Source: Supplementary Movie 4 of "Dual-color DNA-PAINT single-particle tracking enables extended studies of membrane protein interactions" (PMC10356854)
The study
The authors track single membrane proteins on supported lipid bilayers and on live cells. A DNA docking strand is attached to the protein, and short dye-labelled imager strands from the solution bind to it transiently. TIRF microscopy excites only a thin layer above the glass.

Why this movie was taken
It is part of a screen of ways to coat the glass for live-cell imaging. Each column is one surface, named at the top: BSA, PLL (poly-lysine), fibronectin, DSPE-RGD (lipid carrying the integrin-binding RGD peptide), PLL-PEG-RGD, ICAM (adhesion protein, on a bilayer) and DSPE-PEG-RGD (PEGylated RGD lipid, in a bilayer). Rows are channels, all in grey: ATTO643 imagers (top), Cy3B imagers (middle), and the GFP signal of the adhered cells (bottom). The cells are probably Jurkat T cells expressing a GFP-tagged membrane protein; the movie legend does not name the line. Exposure 80 ms, replayed at 25 fps; each field is 20 µm. No clock is printed.

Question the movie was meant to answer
How do the surfaces compare in the imager signal in each colour channel and in the attachment of cells?

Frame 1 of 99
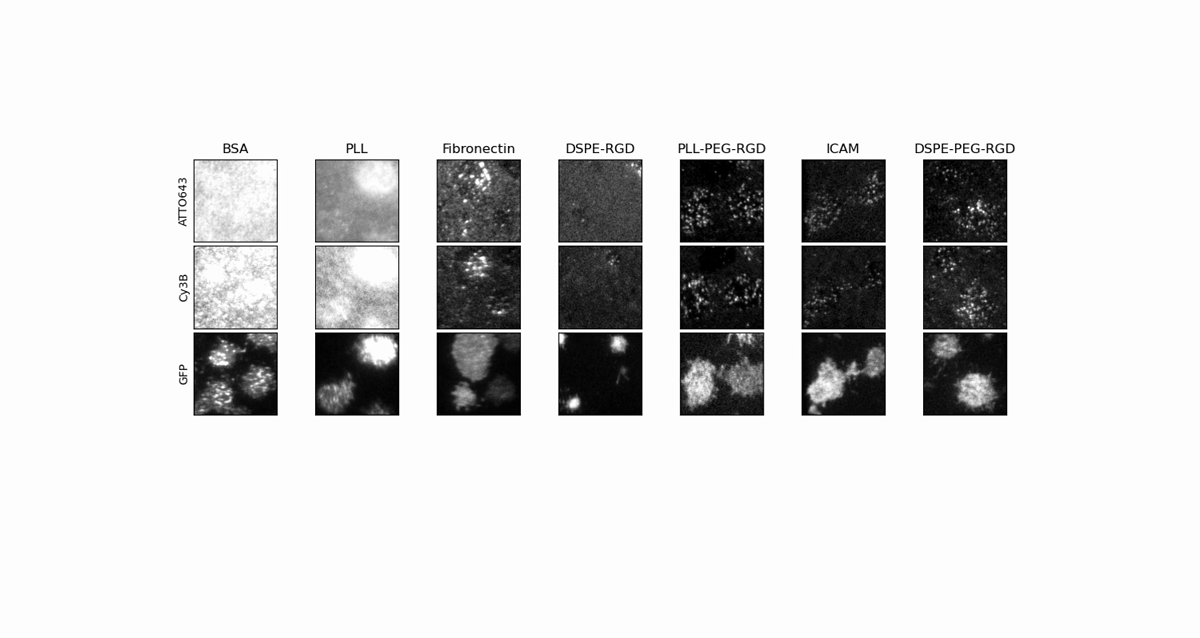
Each cell, probably a Jurkat T cell, carries membrane proteins bearing a DNA docking strand, and an imager that pairs with the strand holds its dye still enough to appear as a spot until it unbinds and another can replace it. Tracking therefore needs a coating that holds the membrane within the thin TIRF layer without capturing imagers itself, and the screen tests both demands.

At the start, BSA and PLL fail the second: imager signal floods both channels, burying single molecules. Polycationic PLL probably attracts the DNA phosphates; BSA probably leaves sticky glass exposed. On PLL the strongest glow in both channels lies over the brightest GFP cell, so cells add to it. On BSA the cells touch through broken GFP patches. Fibronectin supports broad footprints, and the brightest spots lie within them, over a raised ATTO643 haze. DSPE-RGD shows few spots over an even ATTO643 haze, and cells make only small contacts; the main ATTO643 group lies where there is no GFP contact.

On PLL-PEG-RGD and DSPE-PEG-RGD, cells form broad footprints with fine protrusions, and both imagers concentrate beneath them, as expected if PEG repels DNA while RGD engages integrins. On ICAM, which T cells normally bind through LFA-1, the cells are irregular and joined by a thin membrane bridge; spots follow the cells but are dimmer, especially with Cy3B. One frame cannot show whether spots diffuse or are stuck.

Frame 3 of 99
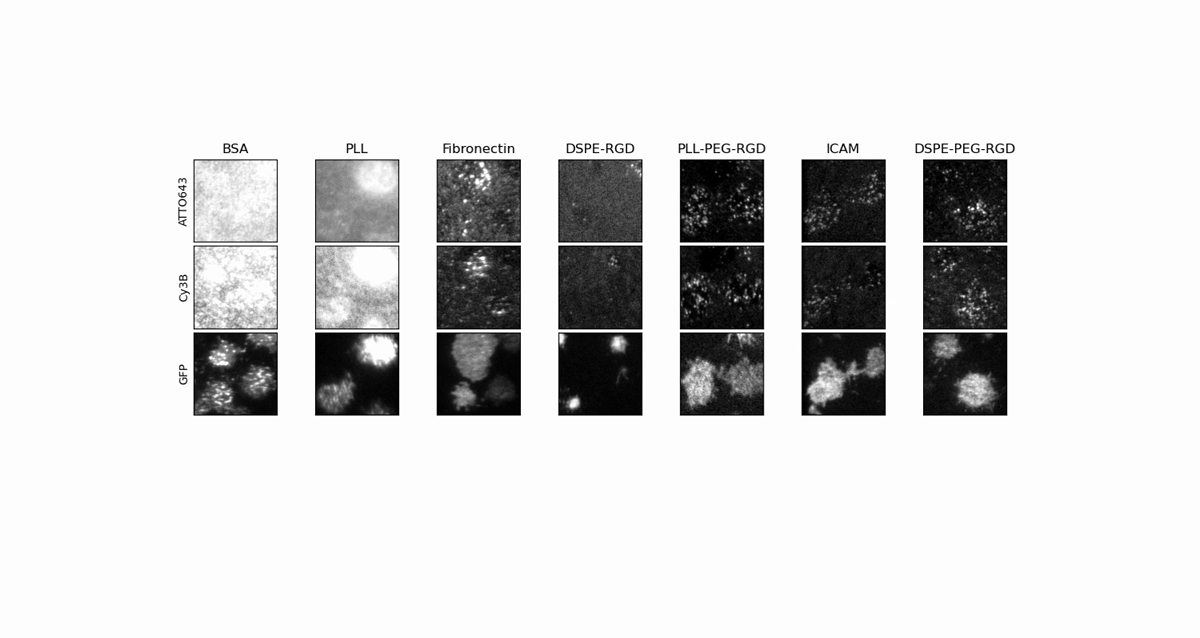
The cells keep their grip on every surface over these two exposures, about 160 ms, which is too short for actin-driven spreading or retraction to show at this scale. On ICAM even the thin bridge between cells stays intact, and the footprints on both PEG-RGD coatings keep their outlines.

Beneath those footprints, the imager spots rearrange slightly in position and brightness while staying in the same zones. A membrane protein diffusing at roughly 0.1 µm²/s, a typical value from other work, would travel only about 0.25 µm in this time, so small shifts are what mobile proteins would give. Imager exchange and camera noise could produce similar changes, and I cannot link individual spots with confidence. The brightest spots on fibronectin and DSPE-PEG-RGD largely persist, so those imagers are probably still bound, to slow or clustered proteins or to the surface itself.

BSA and PLL remain flooded, so their background is not a passing fluctuation.

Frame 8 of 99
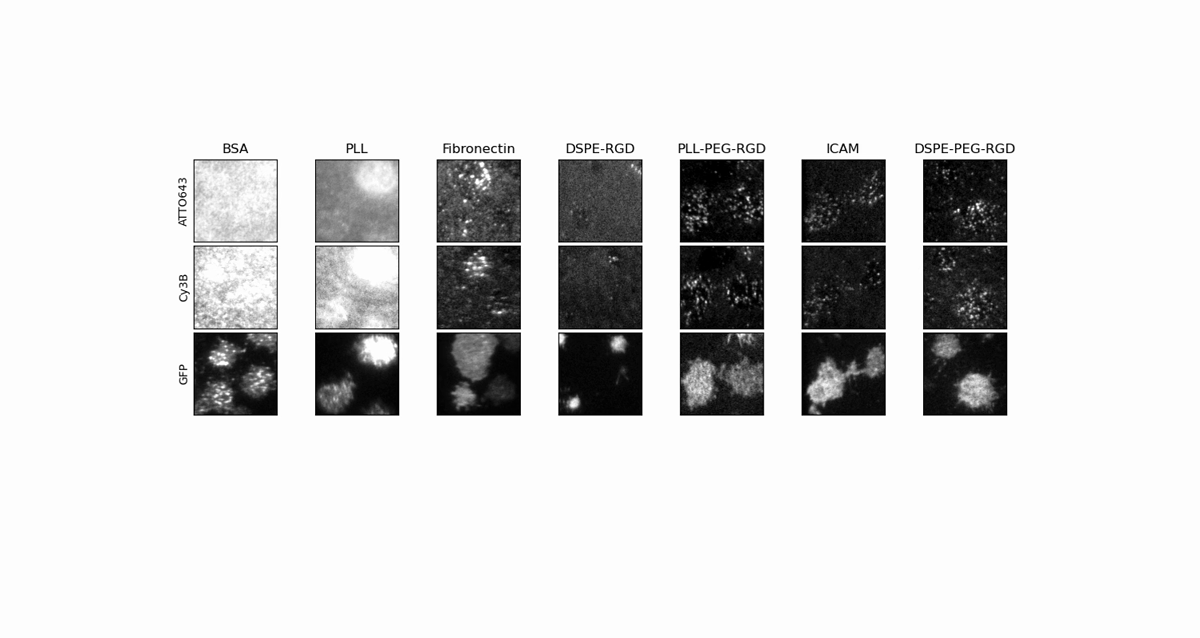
Over these five further exposures, about 0.4 s, the cells neither spread nor let go: every footprint keeps its outline, and the ICAM bridge stays intact. Below that bridge, a very faint membrane strand already lies within the TIRF layer, with its outer end a few micrometres away over the bilayer.

The molecular layer is livelier. Beneath cells on both PEG-RGD coatings and ICAM, the fine pattern of imager spots changes while the occupied zones stay fixed, as expected from membrane proteins diffusing within the contact (about 0.4 µm at the assumed 0.1 µm²/s) plus imager exchange. The exception is a row of bright ATTO643 spots at the edge of the larger DSPE-PEG-RGD cell, which keeps its place.

On fibronectin the brightest ATTO643 and Cy3B spots also hold nearly the same places, so those imagers probably sit on immobile or clustered proteins, or are trapped beneath the cell. The lower Cy3B spots lie under the dim third cell.

On PLL, the strongest imager glow still coincides with the brightest GFP cell. Surface binding alone does not explain that; probably this cell retains imager, perhaps through a damaged membrane, although spectral bleed-through could contribute, less plausibly into the far-red ATTO643 channel.

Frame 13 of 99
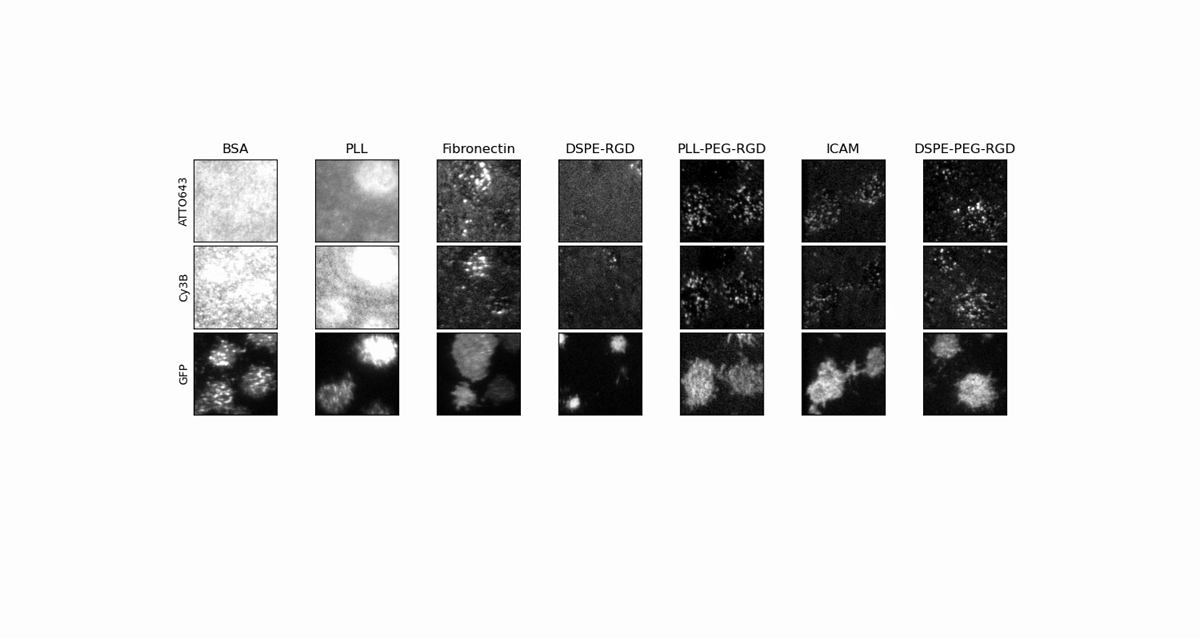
The cells hold steady through another 0.4 s, so their contacts have now kept their shape for about 1 s on every coating. On BSA the individual GFP patches also stay in place. Freely diffusing proteins alone would blur such patches, so they probably mark fixed points where ruffles or microvillus tips press into the TIRF layer, while the membrane between them arches away. On ICAM, the bridge and main outlines persist; small brightness changes within the cells are no larger than flicker.

Imager spots beneath the ICAM and PEG-RGD cells keep reshuffling within the footprints, apart from the fixed ATTO643 row on DSPE-PEG-RGD, with little signal on neighbouring bare bilayer or coating. That supports labelling of mobile membrane proteins, though imager exchange still cannot be separated from diffusion.

On fibronectin, the lasting spots remain, and they lie within the GFP outlines of the cells, many of the lower ATTO643 spots matching the small cell. They are therefore more likely cell-bound than scattered on the coating. BSA and PLL stay flooded, and DSPE-RGD stays sparse.

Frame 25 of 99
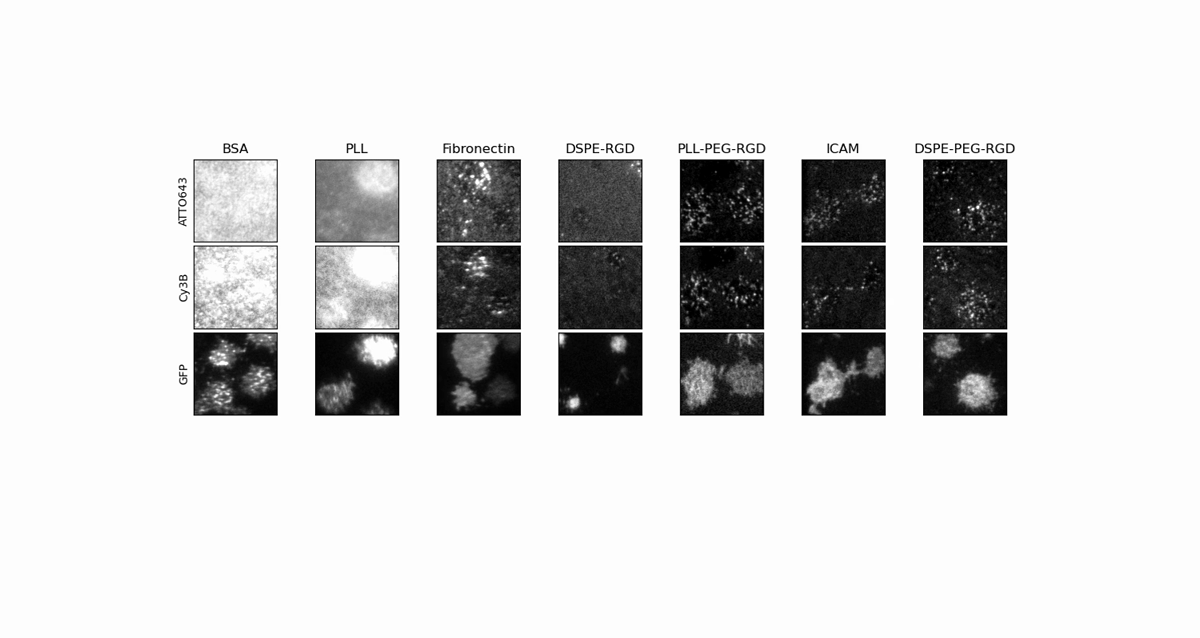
The membrane proteins keep moving or exchanging imagers beneath cells whose contacts stay fixed: over about 1 s more, every footprint, the ICAM bridge and the BSA patches hold, so adhesion has been steady for about 2 s.

The longer gap separates mobile from immobile label. At the assumed 0.1 µm²/s, a protein would travel about 0.6 µm, enough to scramble a spot pattern. Cy3B comes close to that under the ICAM and both PEG-RGD cells: the new arrangement shares less than half its pattern with that of 1 s earlier, yet stays within the footprints. ATTO643 changes more slowly. On DSPE-PEG-RGD the row of bright ATTO643 spots along the edge of the larger cell has not moved, although dimmer neighbours have, so part of the label there is probably on immobile proteins or clusters, or stuck between cell and coating. Cy3B does not show the same row, so the trap is not simply a place where every labelled protein gathers.

On fibronectin, the main clusters keep their places. Diffusion above roughly 0.02 µm²/s should have displaced them visibly, so their imagers probably mark immobile clusters on the cells or material trapped beneath them. BSA and PLL remain flooded, and DSPE-RGD sparse.

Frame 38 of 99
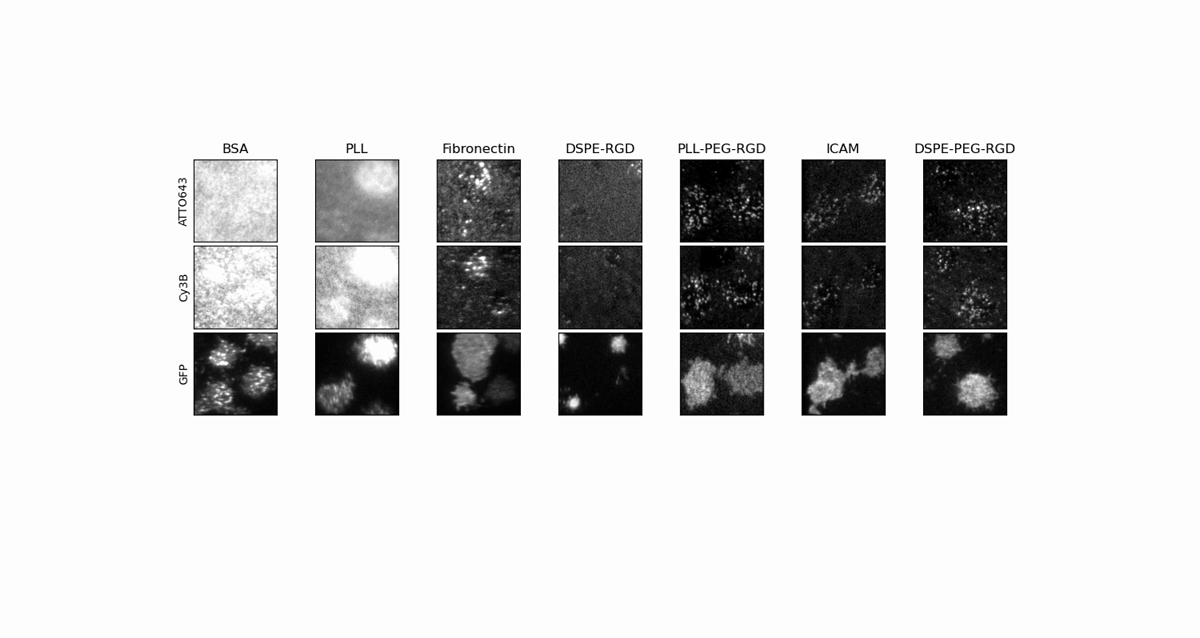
The membrane proteins keep reshuffling beneath stationary cells, and their labelling is holding up. About 1 s later, the spots under the ICAM and both PEG-RGD cells form largely new patterns at similar density, with no obvious loss of spots in either channel, while the fixed ATTO643 row on DSPE-PEG-RGD stays. The GFP, which cannot be exchanged, has meanwhile dimmed by roughly a tenth on ICAM and PLL-PEG-RGD, probably by bleaching. Steady imager spots beside a fading GFP are what replacement of lost imagers would give, though long-lived dyes would look the same.

The cells also shape the background. On ICAM, the Cy3B haze looks darker beneath the smaller cell than over the bare bilayer, apart from discrete spots. The closely apposed cell probably displaces free imager solution from the TIRF layer, while imagers bound to its proteins still shine. On PLL-PEG-RGD, a sharply bounded zone beside the upper projections lacks haze, spots and GFP alike; a pressed-down cell without GFP or docking strands would do this, but nothing here identifies it.

Footprints, protrusions and the ICAM bridge hold, so adhesion remains steady. The fibronectin clusters persist too, strengthening the case for immobile material. BSA and PLL stay flooded, and DSPE-RGD sparse.

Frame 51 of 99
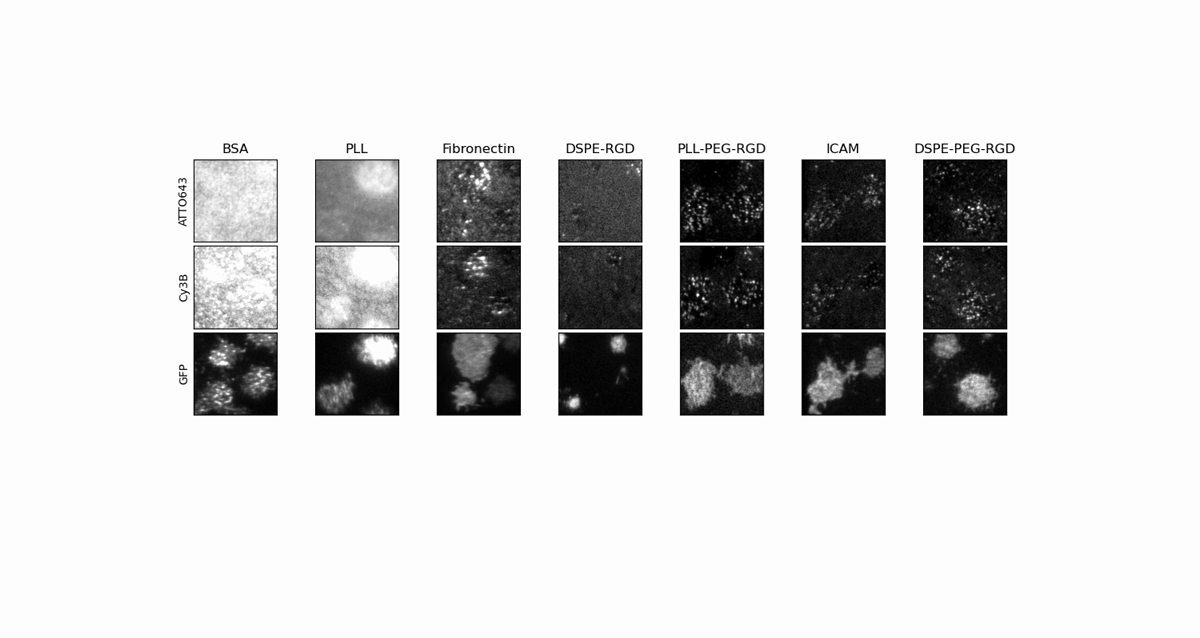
The larger ICAM cell is slowly pushing out its upper tip while the main contacts hold, at about 4 s. Having stayed level for the first 2 s, the tip now reaches about 0.2 to 0.3 µm further over the bilayer and has brightened even though the cell's GFP as a whole is fading. A slow, steady advance of this kind fits actin-driven protrusion, although membrane settling into the TIRF layer would look similar. Elsewhere the membrane is quiet: the ICAM bridge and the lobe below the larger cell keep their shape, and the slender projections on PLL-PEG-RGD stay separate. The strand below the bridge is now at its faintest along the middle, with its outer end still visible, as if that stretch had lifted slightly.

Beneath the ICAM and both PEG-RGD cells, most imager spots have rearranged again at similar density, so labelled proteins remain available within steady footprints. The fixed ATTO643 row on DSPE-PEG-RGD, the brightest fibronectin clusters and the BSA patches keep their places. BSA and PLL are still flooded. On DSPE-RGD, the few Cy3B spots lie mostly over a small contact that darkens the haze, but the lasting ATTO643 spots lie away from any GFP contact.

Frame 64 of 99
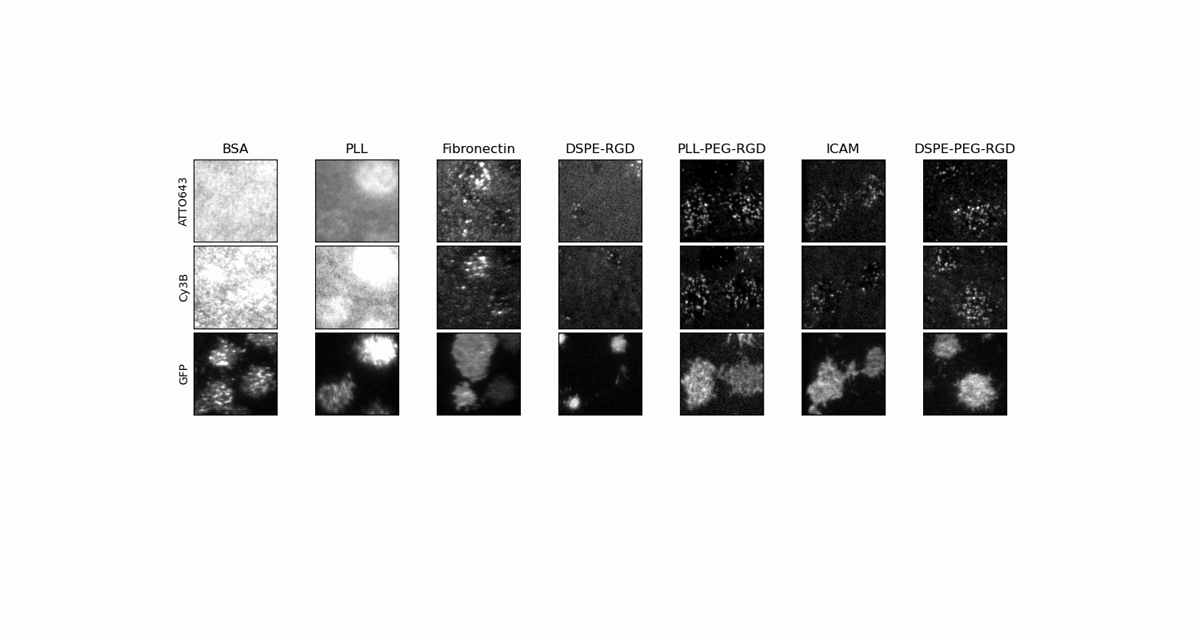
The ICAM cell's upper tip keeps creeping outward while the anchored contacts stay put, at about 5 s. It gains roughly another 0.1 µm, continuing in the same direction, which favours sustained protrusion over random flexing. The strand below the bridge starts to brighten again along its middle near the end of this interval, joining the bridge towards the outer end that has been visible all along; a process already present is probably settling back toward the glass. On PLL-PEG-RGD the projections at the upper edge remain the same separate fingers, and the ICAM bridge and lobe hold their shape. The main footprints neither spread nor retract. On DSPE-RGD, the point where a faint forked strand joins begins to fade while its arms stay bright, so that part may be lifting off.

Beneath the ICAM and both PEG-RGD cells, most imager spots form new patterns at similar density. On DSPE-PEG-RGD, the bright ATTO643 spots along the larger cell's edge persist in every exposure of the interval. Diffusing proteins would not stay in place for 5 s, so these are immobile, or imagers are repeatedly binding at fixed sites. Fibronectin's clusters persist; BSA and PLL remain flooded, and DSPE-RGD sparse.

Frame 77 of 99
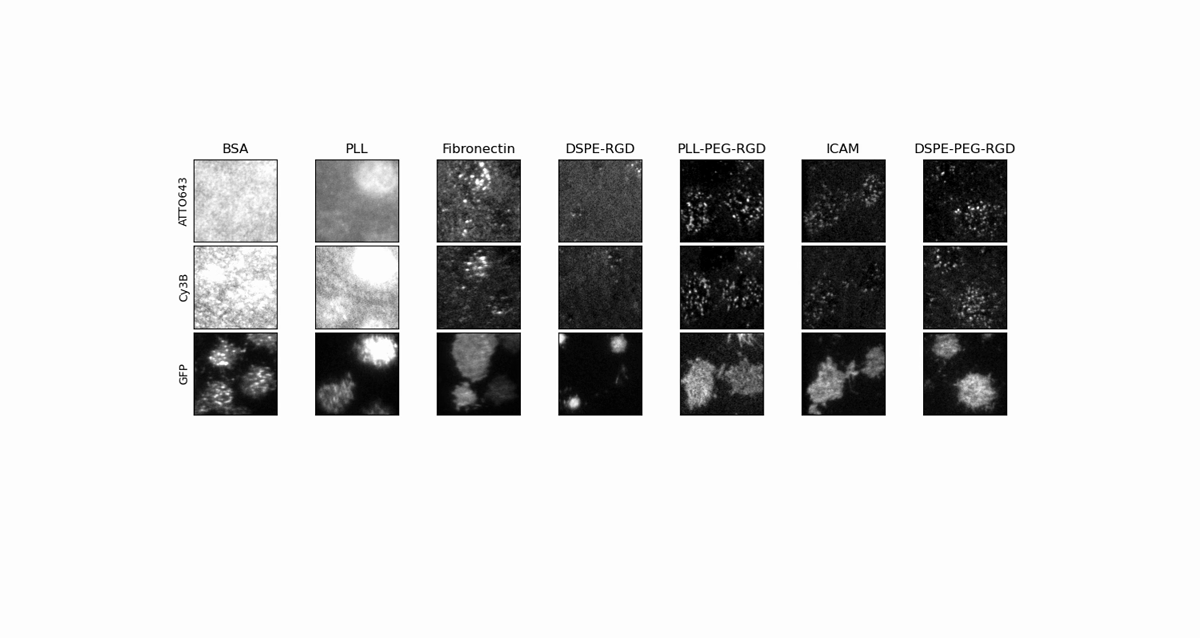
The ICAM cells bring more of a fine membrane process into the TIRF layer while their main contacts stay anchored, at about 6 s. The strand below the bridge has become clear along its middle within about half a second, so it now runs unbroken for 3 to 4 µm from the bridge to the outer piece that was visible before. Because the far end was already in place, the strand did not grow to this length now. Growth would also be too slow: HeLa-cell filopodia advance at about 0.07 µm/s on average (PMC6689027). The stretch between probably settled toward the glass. A fainter neighbouring strand is fading at the same time. The larger cell's upper tip, by contrast, continues its slow advance, which is within reach of actin growth. The fingers on PLL-PEG-RGD keep their arrangement.

On DSPE-RGD, the joint of the forked strand has lost about half its brightness of 2 s ago while the arms remain, so this cell material touches only through thin processes that can lift locally; it adds little membrane for labelling.

Most imager spots keep rearranging at similar density under the ICAM and both PEG-RGD cells, with the ATTO643 row on DSPE-PEG-RGD still fixed. Fibronectin's clusters persist, and BSA and PLL remain flooded.

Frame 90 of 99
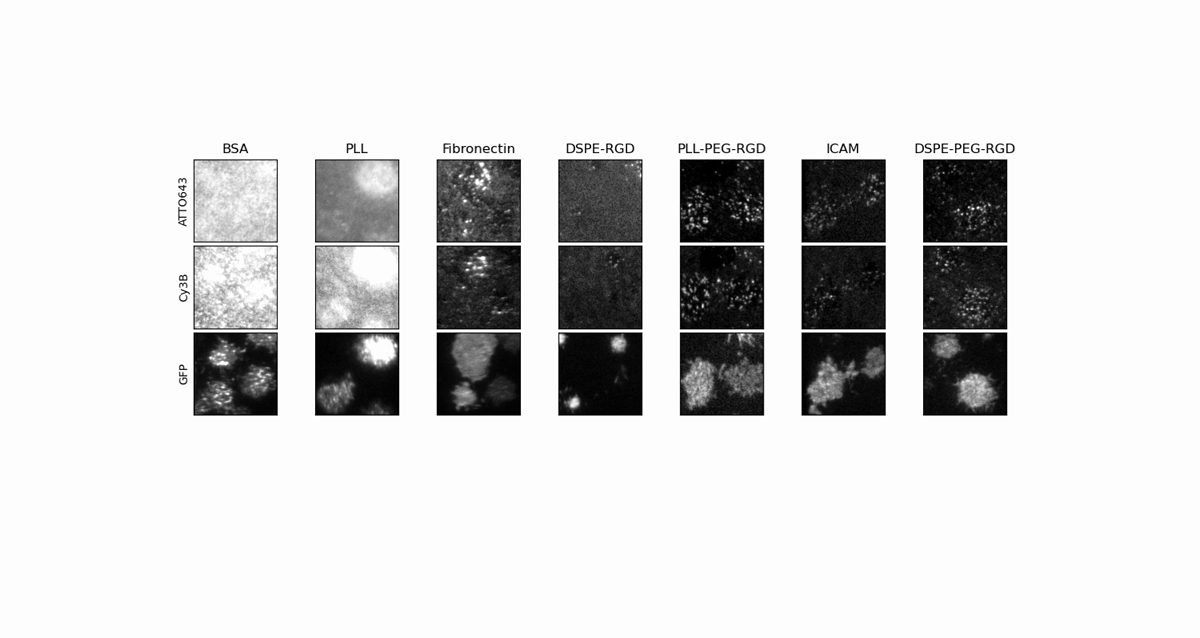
The ICAM cells keep the strand in the TIRF layer along with their anchored contacts, at about 7 s. It still runs unbroken from the bridge to its outer end and is, if anything, slightly brighter along the middle, so once it settled it stayed near the glass for well over a second rather than swinging away. LFA-1 binding to ICAM along the strand could hold it there, but no receptor is imaged. The bridge keeps its shape while fading slowly with the rest of the GFP, and the larger cell's upper tip has moved out a little further. On PLL-PEG-RGD, the fingers stay in the same arrangement. On DSPE-RGD, the joint of the forked strand goes on fading between its arms.

Most labelled proteins keep rearranging beneath the ICAM and both PEG-RGD cells at similar density. On DSPE-PEG-RGD, the bright ATTO643 row at the larger cell's edge still has not moved after 7 s. Immobile proteins, imagers stuck between cell and coating, or repeated binding at a cluster would all look like this; the absence of a matching Cy3B row makes a general diffusion barrier less likely.

Fibronectin's clusters persist, BSA and PLL remain flooded, and DSPE-RGD stays sparse.

